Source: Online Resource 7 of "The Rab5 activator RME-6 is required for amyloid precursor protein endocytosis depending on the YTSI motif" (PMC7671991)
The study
The authors ask how short sorting motifs in the intracellular tail of the amyloid precursor protein (APP), including YTSI and NPTY, contribute to its uptake from the cell surface. They compare normal APP with versions lacking one motif, both motifs or the whole tail, and one whose tail lysines are replaced.

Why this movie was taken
It is one of a set of live antibody-uptake recordings, one APP version per movie. Here mouse neuroblastoma N2a cells were transfected with N-terminally myc-tagged APP lacking both motifs (label: APP delta YTSI/delta NPTY). Surface APP was labelled on ice for 30 min with an Alexa 488-conjugated anti-myc antibody (green), unbound antibody was washed off, and the cells were put in 37 °C medium and imaged immediately. Green therefore marks APP that was at the surface during labelling, wherever it is later. Single panel, widefield, no z-stack, one frame per minute for about 20 min. No clock is printed. Scale bar 10 µm.

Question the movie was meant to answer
Where is the antibody-labelled APP in these cells over time after warming, and does its distribution change?

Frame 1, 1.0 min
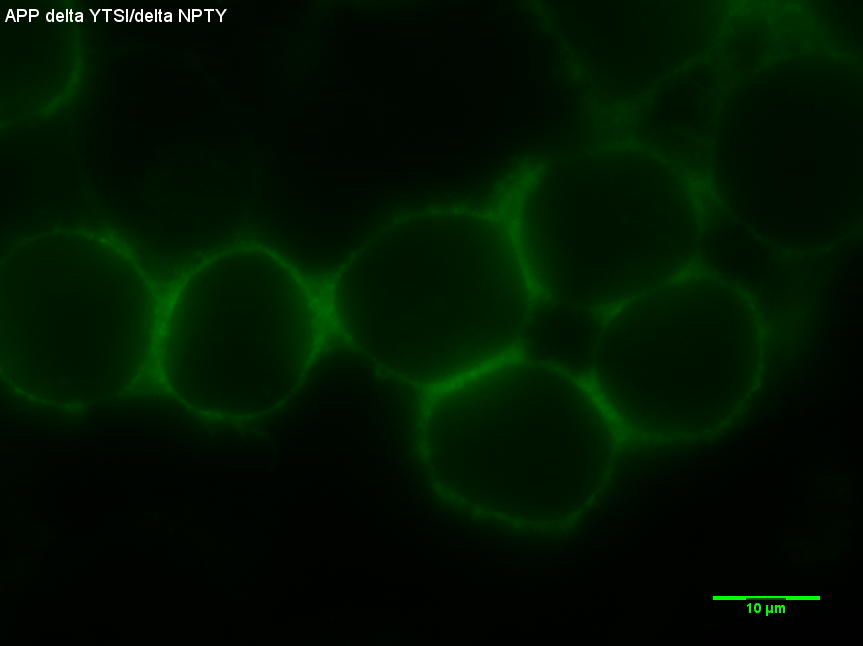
These N2a cells carry APP, a single-pass membrane protein, with its myc-tagged N-terminus outside the cell and a short tail in the cytosol. In normal APP, other work shows that the tail's NPTY motif binds adaptors such as Fe65, Dab and Numb family proteins, helping to load APP into clathrin-coated pits. Endocytosis then carries it to early endosomes, a major site of amyloid-β production, with some APP recycling and some going to lysosomes. YTSI is a YXXΦ signal, the type read by AP complexes, and in other cells it binds AP-3 (PMC5077117). This mutant lacks both motifs, so warming tests whether it can still enter cells without them.

At this first time point the labelled APP is still at the plasma membrane: the anti-myc signal outlines each rounded cell as a nearly continuous rim, and the interiors of the well-labelled cells lack distinct puncta. This is the expected starting state, since cold stops endocytosis and the antibody cannot cross an intact membrane. The faint haze over cell bodies is probably out-of-focus surface signal in widefield. Signal is stronger where neighbours touch, most simply because two labelled membranes lie together or slope through the focal depth; APP enrichment at contacts is possible but unproven here. Dimmer cells probably express less APP. One very dim cell beside the row already holds a faint cluster of granules. Because they are there from the start in a cell with almost no surface label, they are probably autofluorescent organelles and not uptake after warming.

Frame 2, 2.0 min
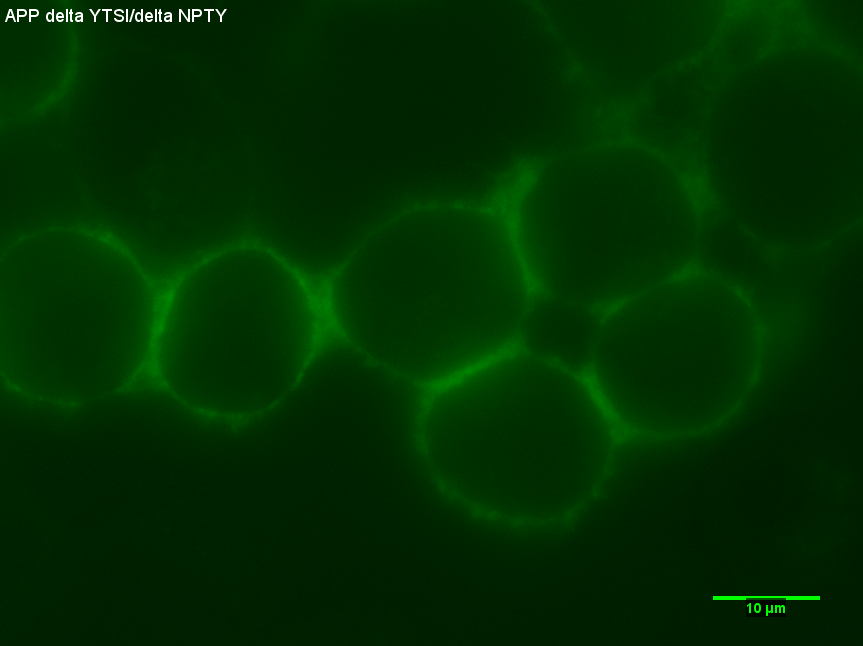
The labelled APP stays at the plasma membrane through this minute. Each cell keeps its rim, the contacts between neighbours remain the strongest sites, and no distinct puncta appear in the cytoplasm. The interiors look slightly brighter, but the cell-free medium brightens just as much, so this is a rise in overall background and not APP entering the cells.

It is too early to call this a block in uptake. In other mammalian cells a clathrin-coated pit typically takes about a minute to form and pinch off at 37 °C, and cargo from many vesicles must then merge in early endosomes before it shows as bright spots. Single vesicles carrying a few antibodies would probably be lost in the widefield haze. The cells may also still be warming. So the result fits slow entry of APP lacking both motifs, but normal APP might not look very different this soon.

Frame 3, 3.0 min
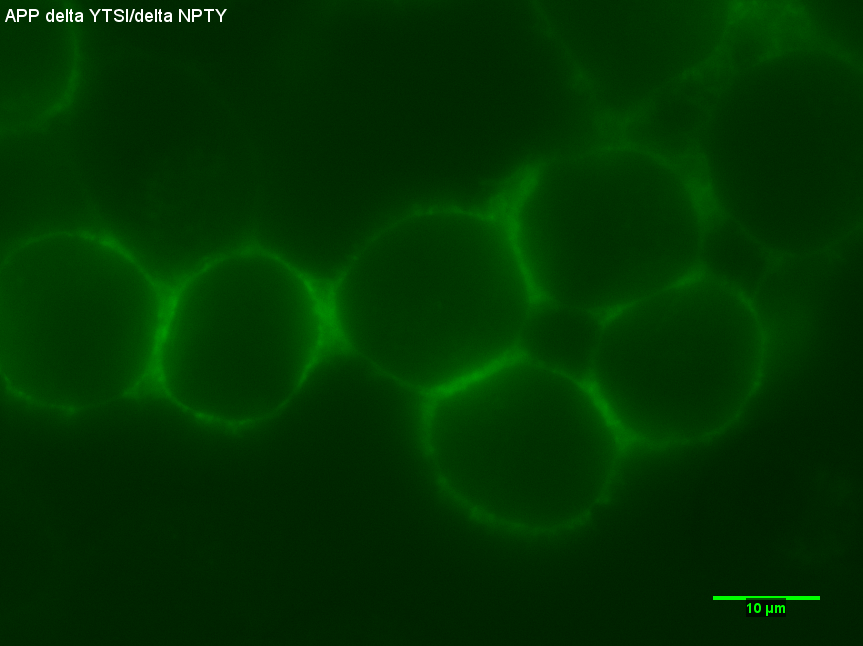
APP lacking both motifs is still held at the plasma membrane after three minutes. The rims and cell contacts keep their label and no puncta have appeared beneath the membrane or deeper in the cytoplasm; the cells shift together, which is stage drift and not migration. The bumps along the free edge of the lowest cell rearrange: separate beads at its base blend together, while a small fold steps outward on the side nearest the far-end cell. With no matching spots inside, movement of fine surface folds or a slight focus change explains this better than uptake.

The bivalent antibody could in principle crosslink APP into patches, which can itself drive internalisation, yet the rims show no progressive clustering. A steady rim does not prove that no APP enters: a small fraction could be taken up, or quickly recycled, without visibly thinning the surface pool. Accumulation in endosomes over the coming minutes would be the more sensitive sign.

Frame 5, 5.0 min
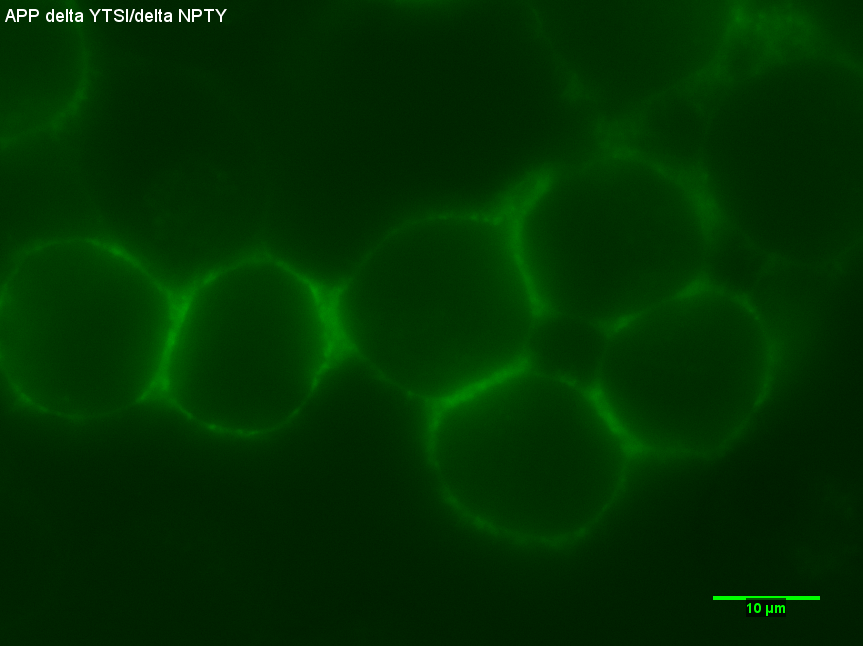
APP lacking both motifs remains at the plasma membrane five minutes after warming: the antibody still traces the rims and contacts, and no cell has built up distinct puncta inside. The absence now means more, because in other mammalian cells efficiently internalised cargo such as transferrin usually reaches early endosomes within about five minutes at 37 °C. In the companion recording of normal APP, small spots are just beginning to gather inside the cells at this age. The difference is still slight, but the simplest explanation is that the mutant tail is poorly recruited into clathrin-coated pits.

The small beads along some rims stay in line with the membrane and were partly present before, so they could be surface folds, small antibody-induced clusters or vesicles just beneath the membrane, which widefield cannot separate.

The cells themselves change shape slightly: the second cell in the row becomes more angular and the outer edge of the cell at the cluster's far end flattens. Rewarming probably lets the cortical actomyosin and microtubules become active again, so a generally inert cell seems a less likely reason for the missing uptake.

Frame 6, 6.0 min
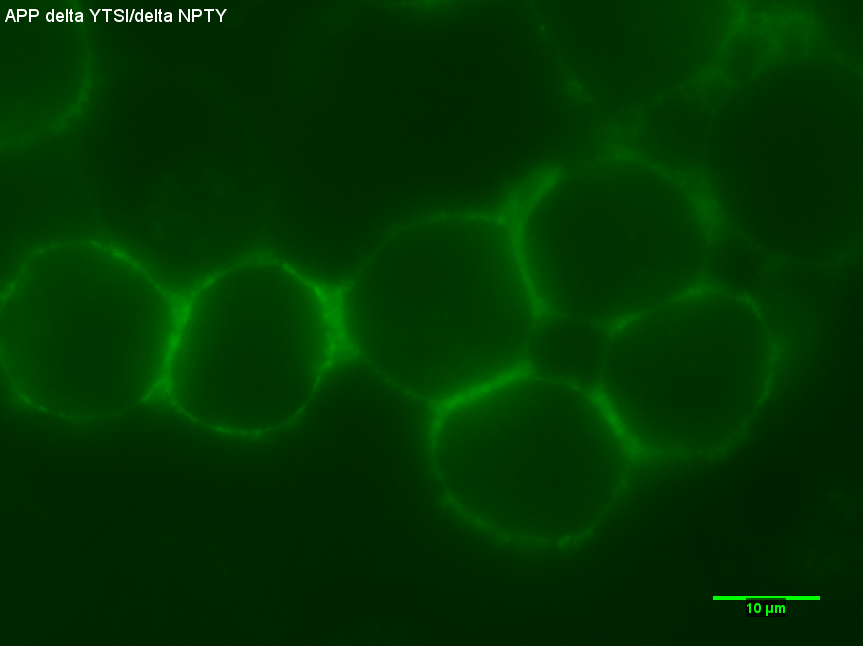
APP lacking both motifs is still at the plasma membrane at six minutes: the rims and contacts keep their label, and no cell has gained distinct puncta in its cytoplasm. One more minute without accumulation continues the pattern of weak or absent net uptake, but does not exclude a small pool that enters and is quickly recycled.

The local changes are at the free edge of the lowest cell, where a labelled patch on its side now bulges outward and a bright bead appears at the cell's base. The bulge points into the medium, the opposite of what endocytosis would produce, so it is probably a small membrane fold or protrusion carrying surface APP. A brighter patch has marked this stretch of rim for several minutes, so a lasting feature seems to be changing its profile. The bead could not be picked out a minute ago; it may be a fold coming into focus or APP gathering into a cluster, and a single frame cannot separate these.

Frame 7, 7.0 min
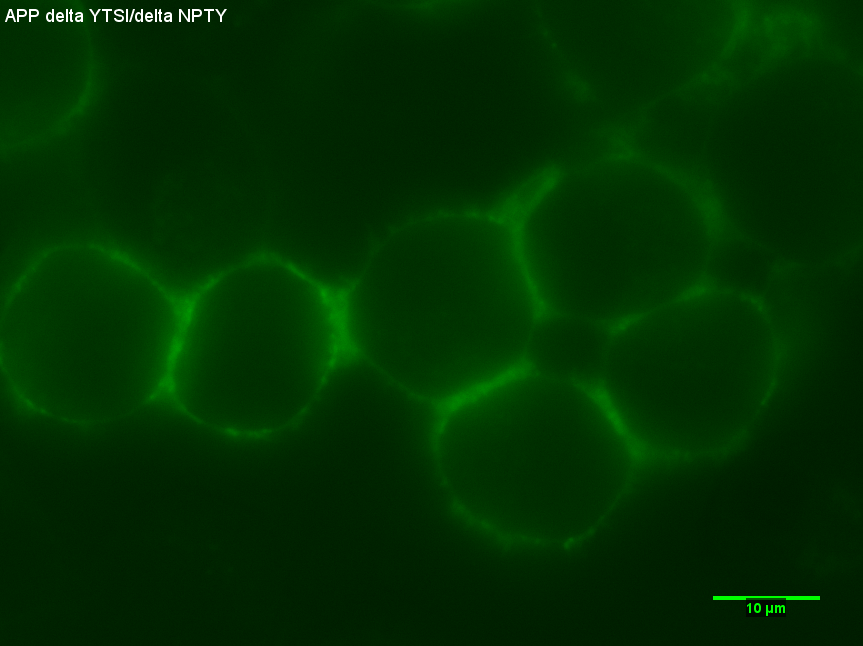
APP lacking both motifs is still held at the plasma membrane at seven minutes. The rims and the broad contacts between neighbours keep their label, and no distinct puncta have built up in any cytoplasm, including that of the strongly labelled second cell in the row.

The lowest cell's surface irregularities change profile without leaving the rim. The bulge on its side is flatter, but a labelled patch remains there and no spot lies inside it. This fits a membrane fold that changes height or focus, and gives no sign of an uptake event. The bead at its base persists and looks sharper, as do short patches along the lower rim of the second cell. These may be longer-lived folds or small antibody-crosslinked APP clusters. They remain in line with the membrane, so they give no evidence of entry, although a vesicle just beneath the membrane would look similar in widefield.

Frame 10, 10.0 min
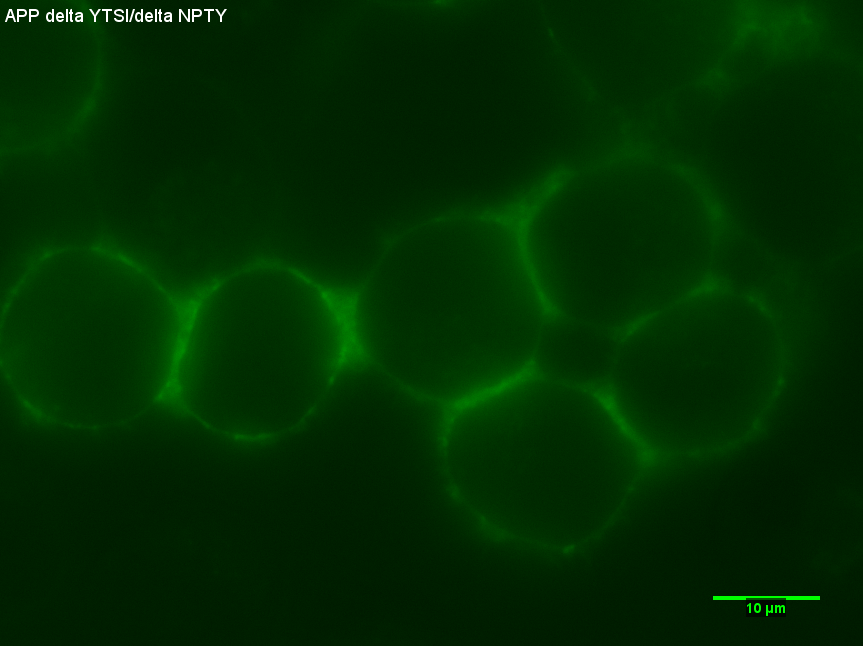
APP lacking both motifs is still retained at the plasma membrane ten minutes after warming. The antibody outlines every labelled cell and its contacts, and no cytoplasm has gained distinct puncta. In the companion recording of normal APP, cells of this age already hold a cluster of labelled puncta, so a mere delay after warming is becoming a weaker explanation than poor recruitment of the mutant tail into coated pits. The rims dim slightly, but so do the cell interiors and the medium. Uptake would move signal from rim to interior, so bleaching or a small focus or illumination change explains this better. Slow entry or rapid recycling remains possible.

The bead at the base of the lowest cell stays on the rim but creeps along it, by about 1.4 µm between eight and ten minutes. It outlasts a typical clathrin-coated pit and moves in the plane of the membrane, favouring a mobile fold or antibody-crosslinked APP cluster. Labelled patches persist on that cell's free side, again without spots appearing inside.

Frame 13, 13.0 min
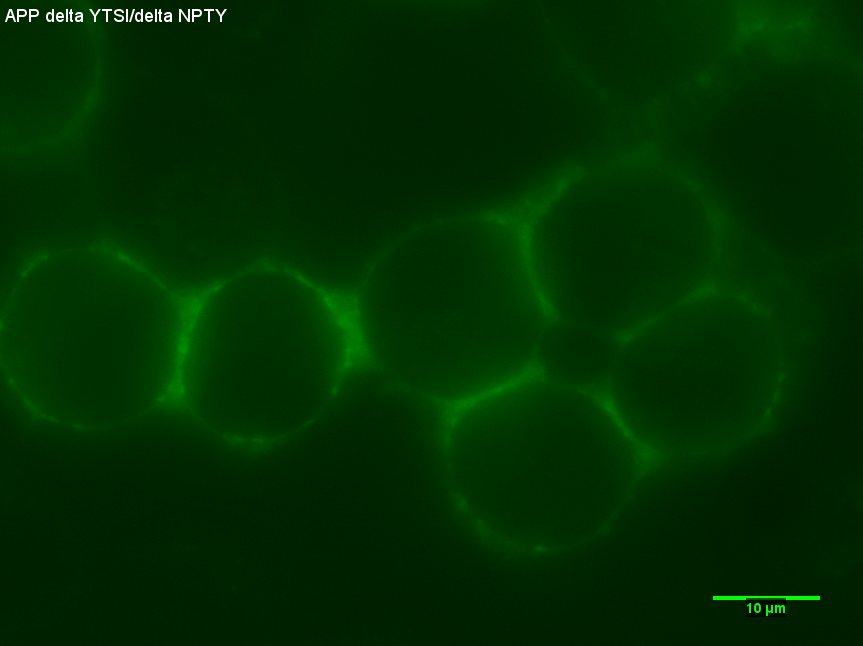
APP lacking both motifs remains at the plasma membrane at thirteen minutes: the antibody still traces the rims and contacts, and no cytoplasm has gained distinct puncta. Each further minute without endosomal accumulation strengthens the case for poor net uptake. Rapid recycling of a small pool still cannot be excluded.

The bright bead at the base of the lowest cell now lies nearly 3 µm further along the rim than at ten minutes, with about 1.6 µm of that in the last minute, while the cell's base has become rounder. Its steady creep in one direction before this step favours a fold or crosslinked APP cluster sliding in the membrane, perhaps carried by the moving cortex. For the last step alone, one bead may have faded as a neighbour came into focus. Either way, the label stays in line with the membrane and does not move inward.

The broad contacts look slightly more granular, probably from overlapping membrane folds or a small focus change, since their label does not spread into the adjoining cells.

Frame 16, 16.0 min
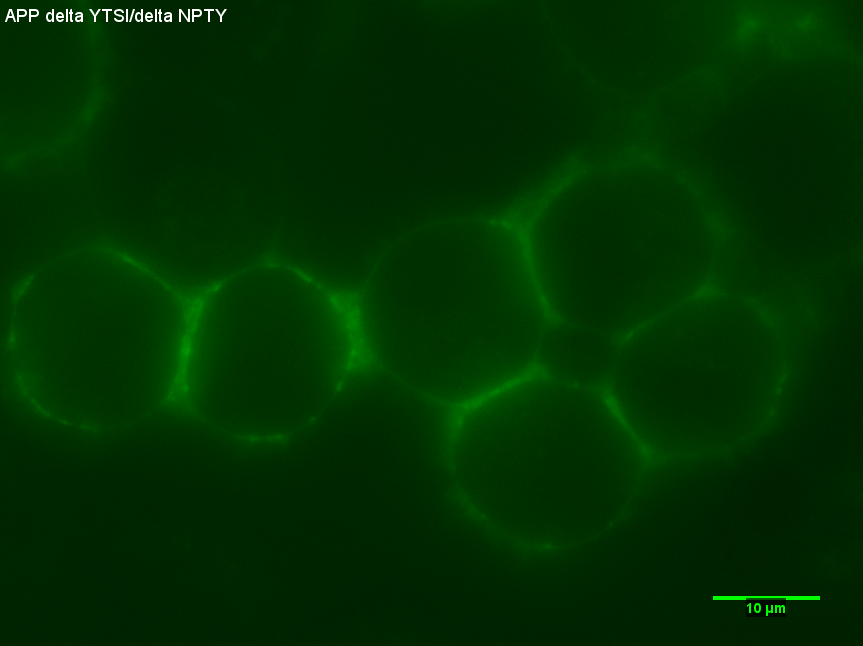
APP lacking both motifs is still held at the plasma membrane sixteen minutes after warming. The antibody marks the rims and contacts, and no cell, including the two strongly labelled ones at the end of the row, has gained distinct puncta in its cytoplasm. This continues to fit poor net uptake, most simply because the mutant tail recruits too little endocytic machinery.

The label along the free rims of those two cells is now clearly beaded, with short patches around the end cell's outer side and along the second cell's base. Some patches were already present at thirteen minutes and stay in line with the membrane, so they are probably folds or small antibody-crosslinked APP clusters. If they are clusters, crosslinking has not driven visible accumulation inside. Vesicles just beneath the membrane remain possible.

The bead at the base of the lowest cell has kept its new place on the rim, so its earlier shift was not the start of steady travel.

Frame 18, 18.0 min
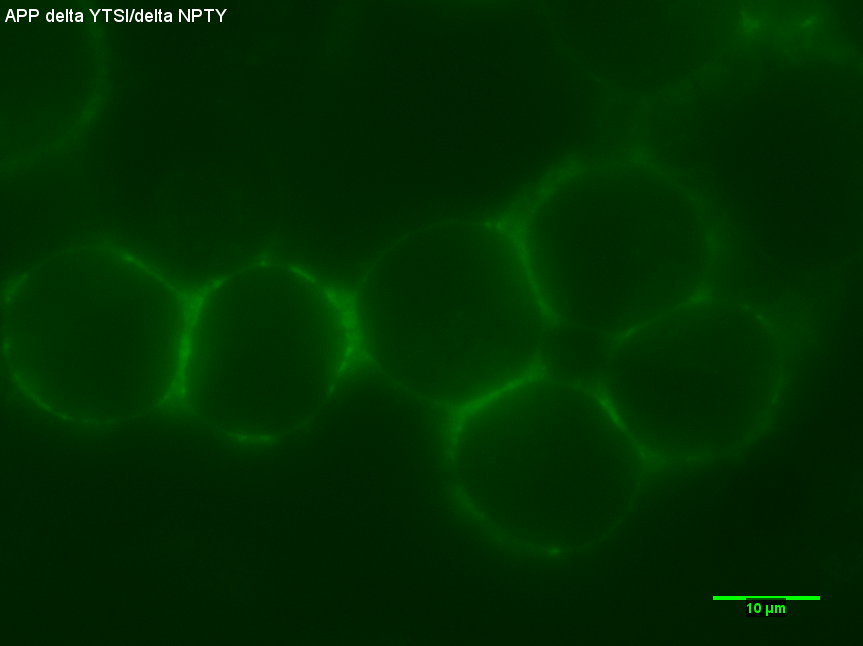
APP lacking both motifs is still at the plasma membrane at eighteen minutes. The rims and contacts keep their label, and no cytoplasm has gained distinct puncta, so net uptake over nearly the whole recording is too low to see. This fits a tail that recruits too little endocytic machinery. N2a cells can internalise APP in this assay: in the companion recording of normal APP, label collects in bright puncta inside the cells, and in the one with the dynamin inhibitor Dynasore it does not.

The beading along the end cell's outer rim has softened, as has that on the far side of the cluster, while the patch at the second cell's base persists. No spots appear inside where the beading fades, so a slight focus change or flattening of folds is more likely than internalisation. The bead at the lowest cell's base has slipped back along the rim by about 1 µm, mostly between sixteen and seventeen minutes. Movement both ways in the membrane plane suits a fold or cluster carried by the cortex, not a vesicle heading inward.

APP held at the surface can be cut by α-secretases, as other work shows, which would release the myc-tagged ectodomain with its antibody. Such loss may add to the slow dimming of the rims, but this movie cannot separate it from bleaching.

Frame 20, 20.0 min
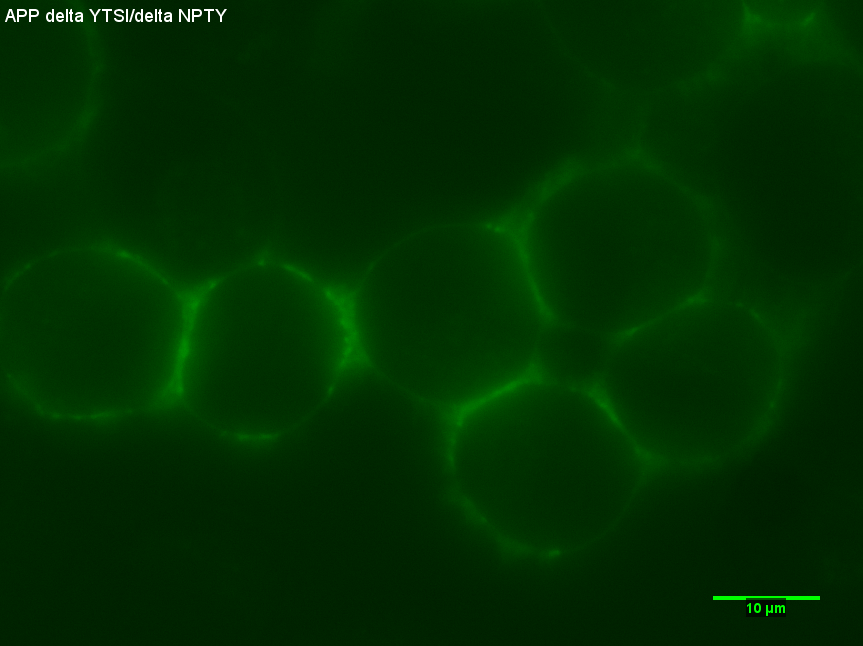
APP lacking both motifs ends the recording where it began, at the plasma membrane. At twenty minutes the antibody still outlines the rims and contacts, and no labelled cell has built up a cluster of puncta, whereas cells with normal APP in the companion recording have conspicuous ones by this age. A single faint speck now lies inside the end cell's outer rim, far weaker than the rim's own beads. As it appears while that cell changes shape, it may be surface membrane coming into focus, though one vesicle is possible. These N2a cells therefore show no visible net uptake of this mutant, best explained by poor recruitment into coated pits. Slow entry or rapid recycling below widefield detection remains possible, and this movie cannot tell which motif matters more.

The cells are still mechanically active. In the last minute the end cell broadens outward, its base flattens and its lower outer side becomes angular, probably through cortical actomyosin remodelling or a change in adhesion. Most of its label follows the new outline, although part of its outer rim now lies beyond the field. The lowest cell's free side bulges again where labelled patches have persisted, and the bead at its base holds its place, which fits folds that change shape alongside a longer-lived fold or antibody-crosslinked cluster.

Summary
APP spans the plasma membrane, with its myc-tagged N-terminus outside and a short tail in the cytosol. In other work, the NPTY motif binds adaptors that help load APP into clathrin-coated pits, and YTSI is a signal of the type read by AP complexes. Vesicles then carry APP to endosomes, where amyloid-β can be made. These N2a cells express APP lacking both motifs. At 1 min, labelled APP outlines each cell and its contacts, as expected after cold labelling. It stays there at 5, 7 and 10 min, when normal APP in the companion recording is gathering in puncta inside the cells, and still at 16 and 20 min. No labelled cell builds up puncta, most simply because the tail recruits too little endocytic machinery. The rims dim slowly, and the haze over the interiors falls by about a fifth after 2 min when uptake would raise it, so bleaching, focus change or ectodomain shedding is the likelier cause. Some rims become gradually more beaded, while the label stays in line with the membrane. The cells also change shape, notably the end cell at 20 min, so their cortex probably remains active.

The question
The antibody-labelled APP is at the plasma membrane throughout, along free rims and most strongly at cell contacts. Its distribution changes only locally, as patches and beads along the rims, with no visible shift into the cytoplasm. The frames at 1, 5, 7, 16 and 20 min show this. For where most of the label lies, the movie answers clearly: there is no visible net uptake over about 20 minutes. The companion recordings supply the comparison: normal APP begins to form internal spots at about 5 min and has bright clusters by 10–20 min, and the dynamin inhibitor Dynasore prevents this. The movie answers only partly whether uptake is abolished, because widefield could miss sparse vesicles, vesicles just beneath the membrane or rapid recycling. It cannot separate the two motifs' roles. The recordings of APP lacking only YTSI or only NPTY also show no growing clusters in the cells examined, so either loss may impair uptake. That is one field each, and in other work mutating the YTSI tyrosine did not block APP endocytosis (PMC5077117).

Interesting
Labelled APP is strongest at cell contacts from 1 to 20 min. Two apposed or sloping membranes probably explain much of this, but APP can bind APP on neighbouring cells in other work (PMC5371672), so trans-adhesion might add to it. I am unsure. Confocal imaging against a membrane dye, with APP-expressing cells beside non-expressing ones, would test this.

A bead appears at the lowest cell's base at 6 min and persists to 20 min. It creeps and then steps about 4 µm along the rim between 8 and 13 min, and slips back about 1 µm by 17 min. It and the other beads could be membrane folds, antibody-crosslinked clusters or stalled endocytic sites; movement in the membrane plane and the beaded rims of normal-APP cells make me favour the first two. Labelling with monovalent Fab fragments, alongside a membrane dye and a clathrin marker in TIRF, would distinguish them.

The rims dim slowly without interior gain. Longer surface residence may expose APP to α-secretase, and blocking dynamin raises ectodomain release in HEK cells (PMC1208872), but bleaching or focus change is at least as likely, so confidence is low. Measuring released ectodomain with and without a metalloprotease inhibitor, plus a fixed-label bleaching control, would test this.

